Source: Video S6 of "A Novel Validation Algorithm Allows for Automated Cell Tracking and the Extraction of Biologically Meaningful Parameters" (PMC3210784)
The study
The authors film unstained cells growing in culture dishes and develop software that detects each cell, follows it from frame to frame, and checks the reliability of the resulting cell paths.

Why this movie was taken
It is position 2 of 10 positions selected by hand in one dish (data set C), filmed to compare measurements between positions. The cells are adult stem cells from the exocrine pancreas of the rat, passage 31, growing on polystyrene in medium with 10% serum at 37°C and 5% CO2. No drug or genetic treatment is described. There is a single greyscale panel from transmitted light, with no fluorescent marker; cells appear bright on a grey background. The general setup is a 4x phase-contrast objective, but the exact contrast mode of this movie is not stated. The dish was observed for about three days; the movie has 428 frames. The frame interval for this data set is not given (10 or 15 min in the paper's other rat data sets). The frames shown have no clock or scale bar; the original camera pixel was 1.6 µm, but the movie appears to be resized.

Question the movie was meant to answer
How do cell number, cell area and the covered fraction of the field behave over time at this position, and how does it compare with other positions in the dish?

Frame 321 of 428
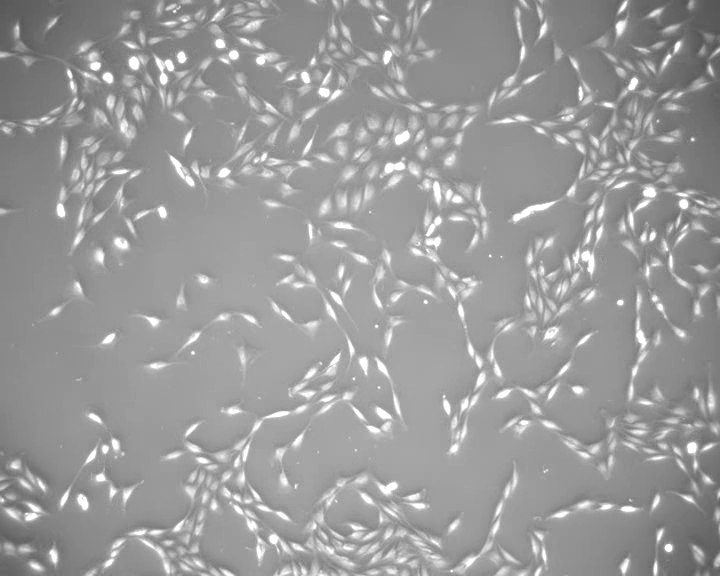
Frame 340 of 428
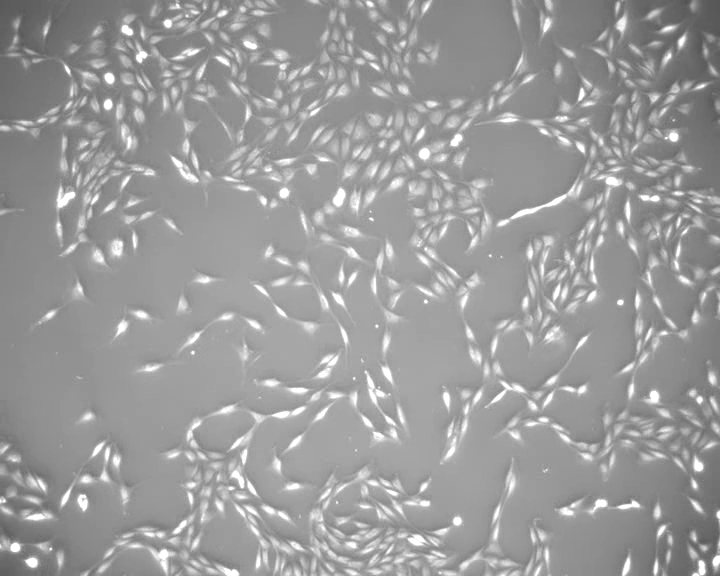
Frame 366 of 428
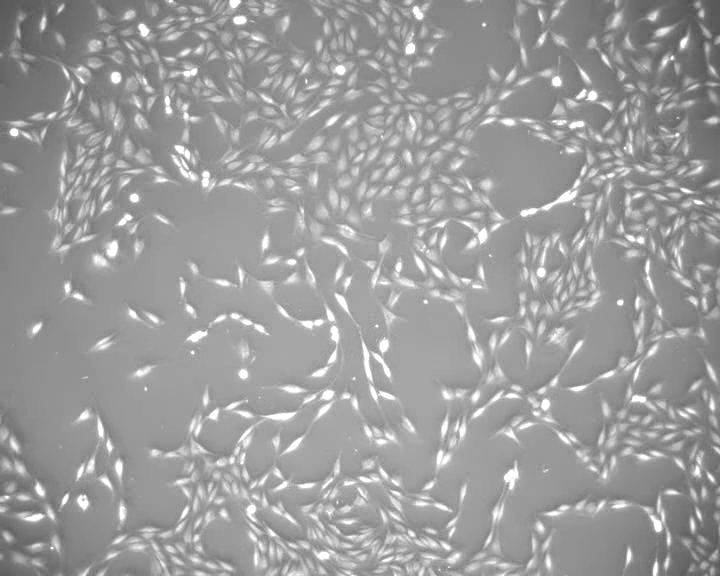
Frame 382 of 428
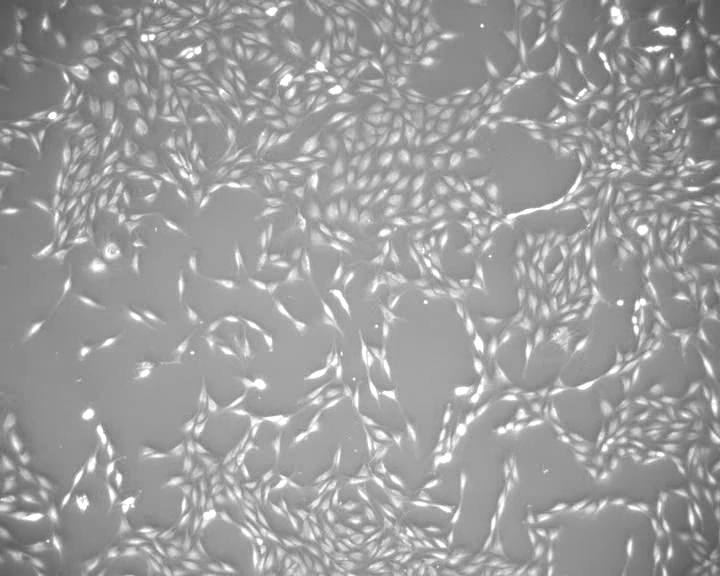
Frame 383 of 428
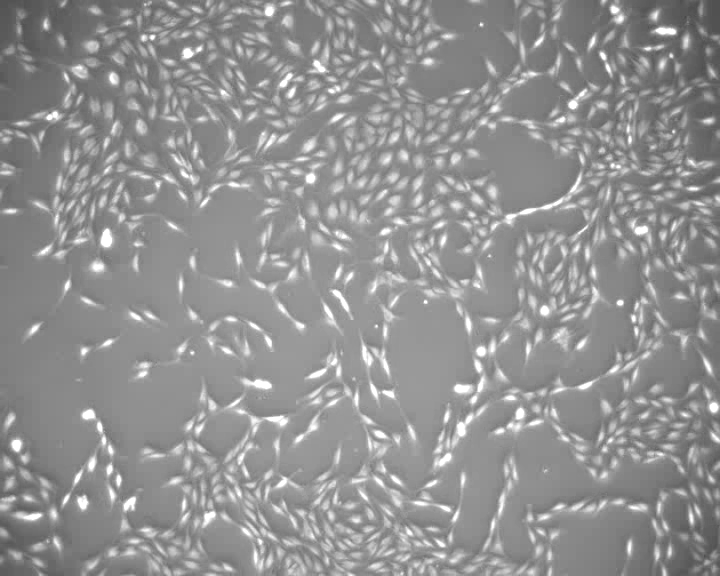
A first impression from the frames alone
The same patch of cells rounds up together twice, about one cell cycle apart. Seen: about five close neighbours are rounded or two-lobed together at frames 318-321, then respread. At frames 403-406 another cluster of about five or six rounds at nearly the same location, with few rounded cells there in the sampled frames between (366-384 is a lull). The gap is about 85 frames (about 14 h at the assumed 10 min), close to the roughly 15 h mid-movie doubling time. Known: sisters and cousins often share cycle timing. Inference: this patch is probably a clone that kept phase for at least one full generation. That would explain both the sheet's lull and its restart without contact arrest. The earlier pair statistic found only about a fifth more near-simultaneous roundings than chance, but it did not test for a return at one cycle length. Sampling is sparse and the cells were not tracked between bursts.

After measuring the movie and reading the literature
Neighbouring cells divide together, then daughters follow
In one patch of cultured rat pancreas stem cells a burst of divisions is followed by a near-quiet spell and a larger burst about 13 hours later, and nearly all of the few daughters that could be followed (8 of 9 firm links) divided in the second burst, as ordinary inherited cell-cycle timing would predict.

What could not be tested comes first. The cause of the shared timing is open: related and unrelated neighbours were not compared at equal distance, and one measurement exceeds what inheritance alone gave in simulation.

The two bursts are real. Read frame by frame, the rounded cells split into two and respread. Within 42 px the detector counts 7 divisions in frames 314-330, 3 across the lull to frame 386, and 12 in 388-410. The lull holds a few more divisions by eye. About 26-27 of 30 sampled detections are true divisions.

The second burst is the next generation. Tracked backwards, its mothers are daughters of the first burst: 8 of 9 firm links divided in frames 389-411, the other at 380, after a mean of 77 frames. Fig. 13 of the paper gives about 71 h for the movie and lifetimes mostly of 10-15 h for these cells, so this is one ordinary cycle.

The patch is not a single clone in step. One founder's four great-line cells divided at frames 225, 233, 249 and 262; the first two lines divided again at 289-305, the others at 318-330, joined by cells from other lines. Timing loosened from a spread of 3.9 to 8.4 frames over the next generation.

The pattern is not special to this patch. Burst-lull-burst sites number 7 here and 16, 8 and 14 in three other positions of the same dish, against shuffled means of 0.8-1.8; none of 60 shuffles per movie reached the observed count. The momentary size of this burst is within chance.

Does inheritance suffice? Simulated independent lineages with 73-frame cycles and a spread of 9 frames gave the lull, the return and 3-23 sites per run. With a wider spread or slower cycle the sites fell to 1-8. No setting matched the same-time excess at 25-40 px: 1.50-1.69 observed in four movies, at most 1.29 simulated. Cousin similarity, group movement and local density were left out of the model and could fill the gap; so could local signalling.

The source paper shows that siblings divide nearly together (Fig. 12) but plots nothing by location. Inherited timing among cousins is known (PMC7018508). The finding is a traced new example of a known process, with an unexplained remainder.

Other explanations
One in-phase clone (first reader): about 5%. Against: the branch split and extra lineages above. A looser version, several small cohorts each in phase, is what I adopt.
Short-range coupling (signal, mechanics or local environment) added to inheritance: about 20%. For: the unexplained 25-40 px same-time excess in 4 of 4 movies (a check v 44), and six cells of different families rounding around frames 315-320. Against: division spread grew from 3.9 frames (birth) to 8.4 (11 links), as drift without coupling predicts, and family mean cycles in touching families ranged 68-88 frames. The simulation omits cousin correlation, movement as a group and local density, any of which could supply the excess.
Chance: rejected for the movie (0 of 60 shuffles reach 7 sites). Not rejected for the size of the momentary burst in this patch.
Dish-wide trigger: under 3%. Pairs at 70-120 px have ratios 0.97-1.16. In S5 this baseline is itself slightly raised at all lags (1.06-1.16).
Immigration: under 5%; the tracked mothers are in the patch by frame 330.

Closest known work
PMC3210784 (source, opened): same cells, siblings divide nearly together; no location analysis. 
PMC7018508 (opened in passages), nearest other: sister, first- and second-cousin cycle lengths correlate in neuroblastoma and mouse ES cells, assigned to inheritance and not to spatial inhomogeneity. Same mechanism; different cells, and no successive local bursts in the passages read. 
PMC9822260 and PMC12271079 (search openings only): models of related-cell cycle correlations. 
Left as new: a traced patch example of burst, lull and second burst, and counts of such sites in four movies. Five searches found no such report; they cover titles and abstracts only.

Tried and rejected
The proposed lagged peak as proof of synchrony: uncoupled lineages give it too. 
First simulation: cells starting from all 84 detections with 73-frame cycles gave about 4300 events, far too many, so its ratios were not comparable; the event-matched run replaces it. Matching needed either only 26 dividing founders or a 100-frame cycle; the real fraction of dividing cells was not measured. 
A long combined run returned no output. 
The simple two-generation spread simulation used a cycle SD close to that of the tracked cells, so it is only a consistency check. 
One sister pair differed by 19 frames; the others by 1, 2 and 4 (four pairs). 
Tracks i/c (swap) and f/m (overlap) are ambiguous. I first assigned the two founder lines to different mothers and corrected this from frames 112-146.

